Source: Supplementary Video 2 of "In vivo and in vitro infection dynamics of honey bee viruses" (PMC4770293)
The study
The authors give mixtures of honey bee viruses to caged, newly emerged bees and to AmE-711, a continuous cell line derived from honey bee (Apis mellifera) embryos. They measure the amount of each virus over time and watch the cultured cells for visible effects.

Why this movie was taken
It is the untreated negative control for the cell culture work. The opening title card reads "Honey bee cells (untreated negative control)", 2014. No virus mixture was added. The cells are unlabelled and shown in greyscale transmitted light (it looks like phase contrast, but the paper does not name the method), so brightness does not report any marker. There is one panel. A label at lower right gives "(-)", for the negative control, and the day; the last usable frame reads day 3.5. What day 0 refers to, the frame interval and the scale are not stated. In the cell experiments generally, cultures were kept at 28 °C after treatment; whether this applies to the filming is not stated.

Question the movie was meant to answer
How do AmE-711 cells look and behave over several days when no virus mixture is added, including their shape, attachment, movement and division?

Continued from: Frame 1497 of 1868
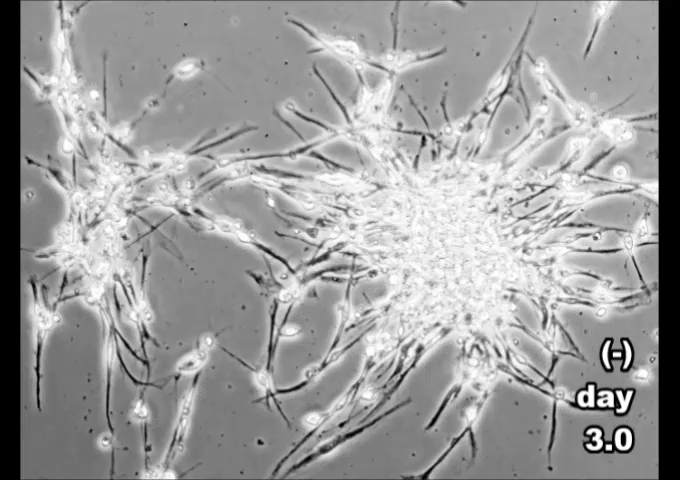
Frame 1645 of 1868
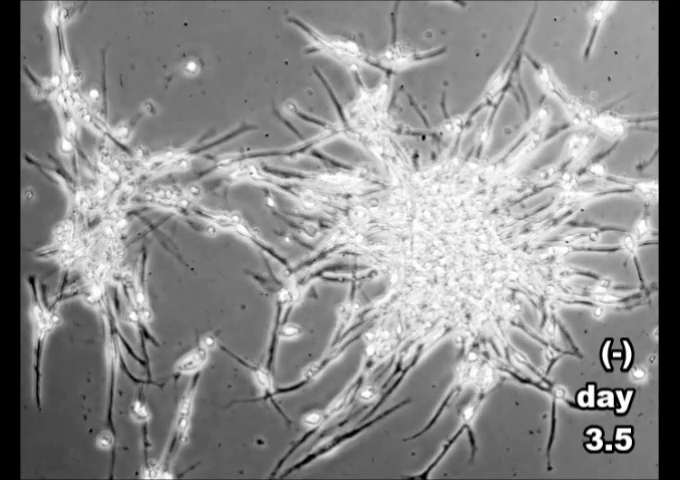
The AmE-711 network stays attached to day 3.5, but the long-spread spindle cell above the left cluster collapses. For most of the interval it keeps its size and a fine strand reaching almost to the round-tipped process. Then the strand becomes beaded and breaks, and over about three hours the body shrinks in length and width to a small bright sphere covering well under half its former area, leaving bits of its process behind. In other animal cells mitotic rounding goes with slight swelling [PMC7423972], while shrinkage marks programmed death [PMC7723978]. Death is therefore the more likely reading; the cause is not visible, and no daughters appear.

Elsewhere cells still protrude. Below the mound, a free process lengthens and curves over bare dish, a cell below the junction extends a thin process sideways, and on the far side another process grows in from beyond the view with a broad, dark tip. All fit actin-driven growth. The large round cell shed from the clump drifts slowly to the neighbouring strand and settles against it, still round.

The older rounded cell at the junction persists without clear division. The mound's visible round bodies accompany a darker view and are not new rounding.

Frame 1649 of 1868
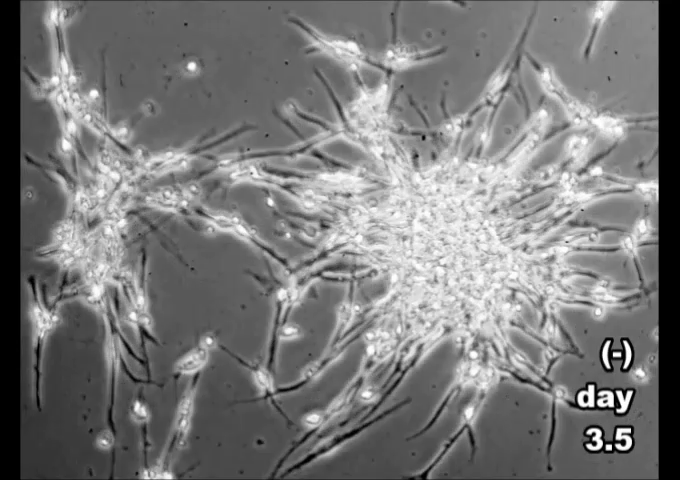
The AmE-711 network holds its attachments over this very short interval, probably about a quarter of an hour at the day label's pace. The spokes, the bridge and the curved free processes below the mound keep their shapes and end points, so their adhesions continue to bear the load and any protrusion or retraction is too slow to show.

The collapsed spindle cell above the left cluster stays small, bright and in place, with no daughters or respreading, and the remains of its process still lie apart from it. This fits the earlier reading of a dying cell, though the interval is too brief to add much. The round-tipped process still stops short of it, and the older rounded cell at the junction is unchanged.

A bright round cell on open dish beyond the mound's lower side, the one that rounded at the start, looks slightly less regular. It may be loosely held and tilting, but the change is too small to call blebbing. The mound's reduced glare accompanies a darker dish, so it does not show cell loss.

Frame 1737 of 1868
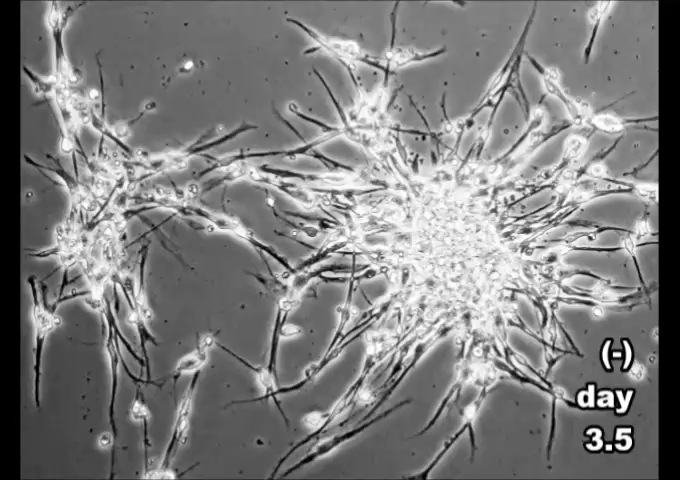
The AmE-711 network stays attached through this stretch at day 3.5, roughly five hours at the label's pace, with its spokes, bridge and process tips largely where they were. Adhesion and tension therefore remain balanced across most of the untreated culture.

The collapsed cell above the left cluster remains a small, very bright body, by the end about half its original length and width, and dark beads mark where its processes had been. It neither respreads nor forms daughters, so death is now much more likely than mitosis. On open dish beyond the mound's lower side, the long-rounded cell turns from a smooth body into a lumpy group of small bodies, which fits blebbing or break-up, though part of the change comes with sharper focus. Both cells lay apart from the network. Below the junction, the sideways process holds its reach, so its tip is probably anchored. The rounded cell at the junction persists without clear division.

Midway, focus changes and many slender dark cells emerge around the mound, while several bright round bodies become outlined ovals or rings. These cells were probably already present, so neither outward migration nor swelling is shown. I see no widespread detachment.

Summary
AmE-711 cells form a network that is probably under tension: a dense, probably multilayered mound sends elongated cells outward, and spindle cells bridge it to a looser cluster. Adhesions to the dish and to neighbours hold this layout while individual tips extend and withdraw, probably through actin-driven protrusion and actomyosin pull. From day 0.0 to 3.5 the main spokes, bridge and cluster persist.

Change is local. A sheet at the junction narrows by day 1.0, is broad again at day 2.0 and is reduced by day 3.0. One long free process is reeled in over about three and a half hours near day 1.5, and another in under an hour near day 2.8. Drifting round cells are caught by attached strands early on, and near day 3.0 the far-fringe clump sheds a rounded cell that settles on a neighbouring strand. A cell below the left cluster rounds after day 2.0 and becomes a joined pair that partly respreads. Near day 3.5 the isolated spindle cell shrinks and probably dies, while new processes grow elsewhere. Mound brightness follows exposure and focus, so growth cannot be judged from it.

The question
The movie answers this partly. It is clear on shape and attachment: untreated cells stay mostly elongated and attached, with no widespread rounding, detachment or collapse (frames 525, 953, 1409 and 1737). In the companion movie of virus-treated cells, by contrast, most processes are beaded or withdrawn and most cells rounded by day 1.5 to 2.0. Movement here is mostly probing and retraction at tips, with little net migration; one spindle cell near the left cluster is an exception, and the late rotation at day 2.5 was the whole view turning. Some rounding (frames 97, 1177), shedding (frame 1497) and probable death (frames 1645 and 1737) occur without added virus, so isolated rounded cells in a treated culture are weak evidence of infection. Division is not answered: the pair below the left cluster is the only candidate I found, and the mound hides its cells. The line doubles in about four days at 32 °C [PMC3720946], so many divisions were not expected. One field cannot show that the culture is virus-free or typical.

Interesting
Rounding has different outcomes. The junction cell stays round for days, its neighbour below slowly becomes lemon-shaped, and the pair below the left cluster respreads in part. That pair could be daughters, since two bodies appear after rounding (near day 2.3), but a small round cell already lay on the first. Time-lapse with a live DNA dye would separate division from neighbour contact.

The isolated spindle cell kept its size for over three days, then lost well over half its area in a few hours after its strand toward the network broke into beads. A second cell lying alone on the dish later became lumpy. Neighbour contact might support survival, but these are two cells, so confidence is low. Viability and caspase dyes in sparse and clustered cells, with deformed wing virus measured in each by in situ hybridisation, would test contact against viral load.

A translucent round body with moving contents is distinct on the lower fringe from about day 0.7, enlarges, and loses its outline after about day 2.8. It could be a vacuolated cell or a hollow clump; I am unsure. Membrane and lysosome dyes with confocal imaging would distinguish them.

